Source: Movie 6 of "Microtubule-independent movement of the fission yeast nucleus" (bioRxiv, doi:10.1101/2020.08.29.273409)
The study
The authors film living fission yeast (Schizosaccharomyces pombe) during interphase growth, using drugs and mutants to ask what positions the nucleus. They analyse cells growing at only one tip.

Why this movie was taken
It tests class V myosins, motors that carry cargo along actin. The cells are myoVΔ, a double deletion of myo51 and myo52, and are treated with MBC (25 µg/mL, begun 15 min before imaging) to depolymerise microtubules. CRIB-3mCitrine binds active Cdc42 and marks growing cell tips, and the septum in dividing cells; it also labels the nucleus, which the authors call artifactual. Contrast appears inverted, so dark means more signal. Two panels, one above the other, each show an example cell under the same +MBC condition; there is no untreated control panel. Frames are maximum projections of spinning-disc confocal sections (11 planes, 0.6 µm apart), registered and probably rotated for display, so blank wedges at panel edges are probably not biological. One frame every 5 min, 255 min in total, at 25°C. No scale bar or clock is visible.

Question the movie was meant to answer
In cells lacking both class V myosins and treated with MBC, what does the nucleus do over time relative to the cell tips?

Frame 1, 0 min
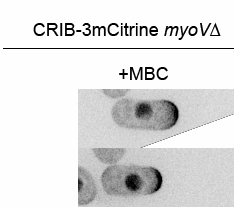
These are two fission yeast cells in interphase, rods that lengthen by adding membrane and wall at their tips. Active Cdc42 at a growing tip promotes exocytosis and, through the formin For3, assembly of actin cables running back into the cell. The class V myosins Myo52 and Myo51 normally work on these cables; Myo52 in particular hauls secretory vesicles to the tip. From other work, the nucleus is usually kept central by microtubule bundles attached to its envelope, which push against both cell ends and so correct its position as the cell elongates. Here MBC, present for 15 min already, should have removed that pushing, and the deletions remove the myosin V motors. The test is whether the nucleus stays put, follows the growing tip or drifts elsewhere, and so whether any movement needs myosin V.

Both cells are polarised at a single end: CRIB forms a strong cap of active Cdc42 at one tip and almost none at the other, so growth should be monopolar, despite the missing motors. Each nucleus, visible through the artifactual CRIB signal, still lies near mid-length, though the upper one sits close to one side wall. The cells are short rods, a little over twice as long as wide. Wild-type cells at the start of the same study's MBC recording look much the same, so this probably reflects early interphase rather than the missing motors.

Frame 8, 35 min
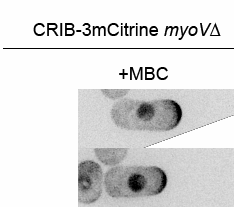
Both cells keep growth confined to the end carrying active Cdc42. The CRIB cap persists there and the opposite end stays nearly bare. The upper cell has lengthened by about 5%, the lower by only a few percent, close to measurement error. Vesicles therefore still reach and fuse at the tip without either myosin V, probably by diffusion and capture by the exocyst, though slowly.

The upper nucleus has moved slightly away from the non-growing end while its distance to the growing tip has changed little, so it has roughly kept pace with elongation and remains near mid-length. The lower nucleus has hardly changed position within its cell; that whole cell shifted in the field, apparently along with its neighbours.

The upper shift hints at tip-directed movement independent of myosin V and, if MBC is fully effective, of microtubules. But with so little growth, an actively moved nucleus cannot yet be told from one carried by cytoplasm or drifting randomly.

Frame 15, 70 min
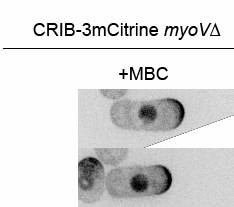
Both cells go on elongating from the tip that holds active Cdc42, each by roughly 5–6% in 35 min, and the lower cell's growth is now clear. The CRIB caps stay broad and strong and the opposite ends stay nearly bare, so polarity and exocytosis there are sustained without myosin V. The neighbour behind the lower cell also builds up CRIB at one end and extends there, probably resuming polarised growth.

The two nuclei now differ. The upper nucleus has again moved away from the non-growing end by about as much as the cell grew, keeping nearly the same distance from the growing tip, and has drifted toward the long axis. The lower nucleus has advanced by only about half of its cell's new length, so its gap to the tip has widened while its relative position stays at mid-length.

Repeated tip-directed movement in the upper cell makes random drift less likely there, and its source, perhaps other actin-dependent forces or cytoplasmic flow, would not need myosin V. The lower nucleus has begun to follow, but moving in proportion to elongation is also what passive carriage would give, and the displacements remain small.

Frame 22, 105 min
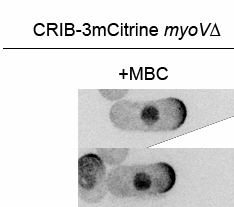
Both nuclei move toward the growing tip without either myosin V, but only the upper one keeps pace with it. The upper cell added about 4% to its length and the lower 4–5%, apparently at the end holding active Cdc42 and somewhat slower than before. The upper nucleus moved away from the non-growing end by most of its cell's new length, so its distance to the growing tip is again nearly unchanged. The lower nucleus took up only about half, holding its relative position while its gap to the tip widened; that cell's dim rear edge makes this measurement less certain.

The movement is gradual, with no jumps, which fits coupling to growth better than random wandering. It could come from myosin V-independent actin forces or from bulk cytoplasm carrying the nucleus; these frames cannot separate them. Both nuclei remain near mid-length.

Polarity in the upper cell wavers briefly: its CRIB cap thins at about 80–95 min, and near 90 min a faint CRIB rim appears at the opposite end, then fades as the cap recovers. The two ends may be competing for Cdc42 activators, though no growth at the far end is evident. The neighbour's CRIB cap has sharpened as that end extends, supporting its renewed polarised growth.

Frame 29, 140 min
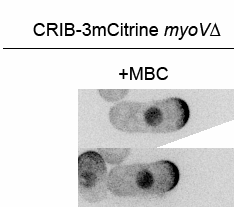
The upper nucleus is now perceptibly off-centre toward the growing tip, as expected if it follows the tip while the cell lengthens at only one end. That cell grew by about 4% and the nucleus advanced by at least as much, so its distance to the tip is essentially unchanged and the extra length lies behind it. With microtubule pushing presumably gone, nothing returns it to the middle, and myosin V is evidently not needed to move it.

The lower cell grew by 4–5%. Its nucleus at first lagged the tip, then made much of its advance in the last ten minutes, so over the whole interval it took up most or all of the new length and stopped losing ground. It has only just passed mid-length. Coupling to the tip therefore looks less even there, as an intermittent force might produce, although a step this small is close to measurement error.

Both tips retain strong active Cdc42. The neighbour extends further, although its CRIB cap has become more diffuse.

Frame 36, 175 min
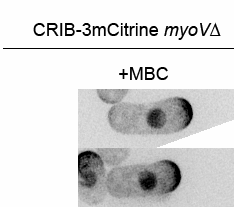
Both nuclei now keep pace, or nearly so, with their growing tips, so this coupling survives without myosin V and, if MBC remains effective, without microtubules. The upper cell lengthened by 5–6%, and most of the new length lies behind its nucleus, which is now more clearly off-centre toward the active Cdc42 cap. The lower cell grew by only about 3%, yet its nucleus advanced at least as far as the tip. It has recovered some of its earlier lag and has also left mid-length, so the coupling there looks intermittent.

That catch-up during slow growth is harder to explain by cytoplasm passively carried with elongation. It favours a tip-directed force, perhaps from actin cables or their retrograde flow, but the excess is close to measurement error.

Both cells increasingly bend, the growing part angling away from the old axis, and that part has become wider than the non-growing part. Losing microtubule-delivered Tea1 might contribute, but wild-type cells in MBC from the same study stay nearly straight and even in width, so the myosin V deletions probably matter too. The upper cell's non-growing end again shows a faint CRIB rim at about 150 and 175 min without forming a cap. The neighbour's CRIB cap has strengthened again, suggesting that its polarity zone fluctuates.

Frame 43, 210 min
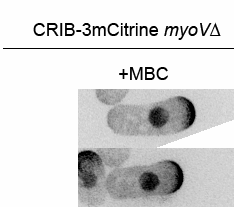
The upper nucleus still tracks the growing tip without myosin V: that cell lengthened by about 4%, essentially all of it behind the nucleus, which now lies nearly three-fifths of the way from the non-growing end. It made most of its advance in the first half of the interval and then nearly stopped while the tip drew slightly away, so nuclear movement and tip extension match over tens of minutes rather than step by step.

The lower cell also grew by about 4%, and its nucleus advanced with the tip, taking up nearly all of the new length. Its gap to the tip hardly changed and it now lies a little further past mid-length. Both cells therefore show the same behaviour here, a nearly constant gap to the growing tip. Uniform stretching of the cytoplasm would instead have widened the gap slightly, but over one interval that difference is close to measurement error.

Both nuclei remain single and round and no septal CRIB appears, so the cells are still in interphase. In fission yeast, nuclear position helps place the division site through Mid1, so such off-centre nuclei could later lead to unequal daughters.

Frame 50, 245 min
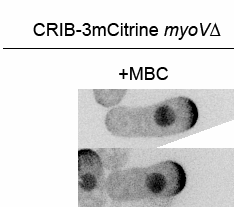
Both nuclei now move toward the growing tip faster than the cells elongate, still without myosin V. In both cells the gap to the tip changed little for the first ten minutes and then closed. The upper cell lengthened by about 5%, but its nucleus advanced further than that, so the gap shrank by nearly a tenth. It now sits almost two-thirds of the way from the non-growing end. The lower cell grew by only 3–4%; its nucleus closed on the tip by a similar or slightly greater proportion, ending clearly past mid-length.

This departs from the earlier near-constant gap and strengthens the case for a tip-directed force, since uniform passive carriage with elongation should not narrow the gap. Candidates are myosin V-independent forces from actin, or pulling through the ER, which is continuous with the nuclear envelope. Neither is visible here. No recentring occurs, consistent with MBC still suppressing microtubule pushing, and active Cdc42 stays capped at the same tips.

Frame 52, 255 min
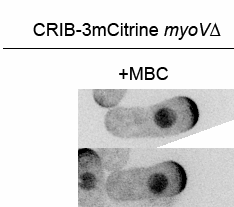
The lower nucleus keeps closing on its growing tip, while the upper one only keeps pace. The lower cell lengthened by about 1%, yet its nucleus advanced roughly three times as far as the tip over ten minutes, narrowing the gap by about 5%. The upper cell grew by 1–2%; its nucleus held its distance from the tip and otherwise shifted sideways toward the cell axis, so its earlier approach has paused. Both now lie almost two-thirds of the way from the non-growing end.

Over the whole movie, both nuclei left mid-length toward the end holding active Cdc42 and never recentred. Myosin V is therefore not required, at least in these two cells, and the repeated closing of the gap argues against passive carriage alone. An actin-dependent or membrane-based pull remains a guess, since neither was perturbed or labelled here.

The cell touching the upper one begins to gather CRIB at its nearer end, plausibly a newly activated polarity zone.

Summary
Fission yeast grow where active Cdc42 directs exocytosis and actin assembly, while, from other work, microtubule bundles push on both ends and keep the nucleus central. Here the cells lack both class V myosins and MBC should have removed microtubules.

At 0 min both nuclei lie near mid-length and each cell has one CRIB cap. Through 255 min CRIB stays capped at that tip and the cell keeps elongating, so polarity and vesicle fusion persist without myosin V. The upper cell lengthens by about 40%, the lower by about a third, slower than two wild-type cells in MBC from the same study, which grow by over half in 230 min. The growing part also widens by up to a quarter and bends, unlike in those wild-type cells.

The upper nucleus keeps a nearly constant distance from the growing tip until about 215 min, then closes on it slightly; it is perceptibly off-centre by 140 min. The lower nucleus hardly moves within its cell at first, then takes up about half of the growth until about 130 min, roughly keeps pace until about 220 min, then advances faster than the tip and restores its starting gap. Both end almost two-thirds of the way from the non-growing end. No septum forms.

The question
In these two cells, the nucleus moves with the growing tip, goes off-centre and does not recentre. The upper cell shows this steadily (0, 70, 140, 210 and 255 min). The lower nucleus stays near mid-length through 140 min, and most of its off-centre displacement comes between 210 and 255 min.

Movement therefore does not require myosin V. Independence from microtubules rests on MBC working, which is not shown. The study's other recordings, two cells per condition, help. In wild-type cells with MBC the nucleus also moves with the tip but stays near mid-length, so the overshoot here is stronger. In for3Δ cells with MBC the cells elongate yet the nucleus barely moves. Elongation alone therefore does not carry the nucleus, and For3-dependent actin cables are probably needed. The force itself is not shown here, and two cells cannot tell whether the overshoot is typical of the mutant.

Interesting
1. Both nuclei advance unevenly, with a late run toward the tip after about 215–220 min that outpaces growth. The linkage to the tip may be elastic or intermittent, or the pull may strengthen as the cells lengthen. Moderately sure of the pattern, unsure of the cause. Imaging actin cables, ER and nuclear envelope together at shorter intervals, then acutely depolymerising actin, would test it.

2. Both nuclei look larger at 255 min than at 0 min, by nearly 30% in diameter in the upper cell and about 17% in the lower. Length and width together suggest cell volume rises by roughly 60–70%, which predicts just under a fifth if the nuclear-to-cell volume ratio is constant, as in other fission yeast cells (PMC9410708). The lower nucleus fits; the upper exceeds it, perhaps because CRIB is not an envelope marker. Measuring volumes with a nuclear-envelope marker would test it.

3. Neither cell builds a lasting second cap, yet the upper cell's non-growing end shows a faint CRIB rim near 90, 150 and 175 min, the first as the main cap thins. A neighbour of the lower cell has a fluctuating cap, and late on the upper cell's neighbour gathers CRIB near their contact. The ends may compete for Cdc42 activators, with the established tip usually winning. This is tentative; compare cap switching with and without MBC in both genotypes, at matched cell lengths.

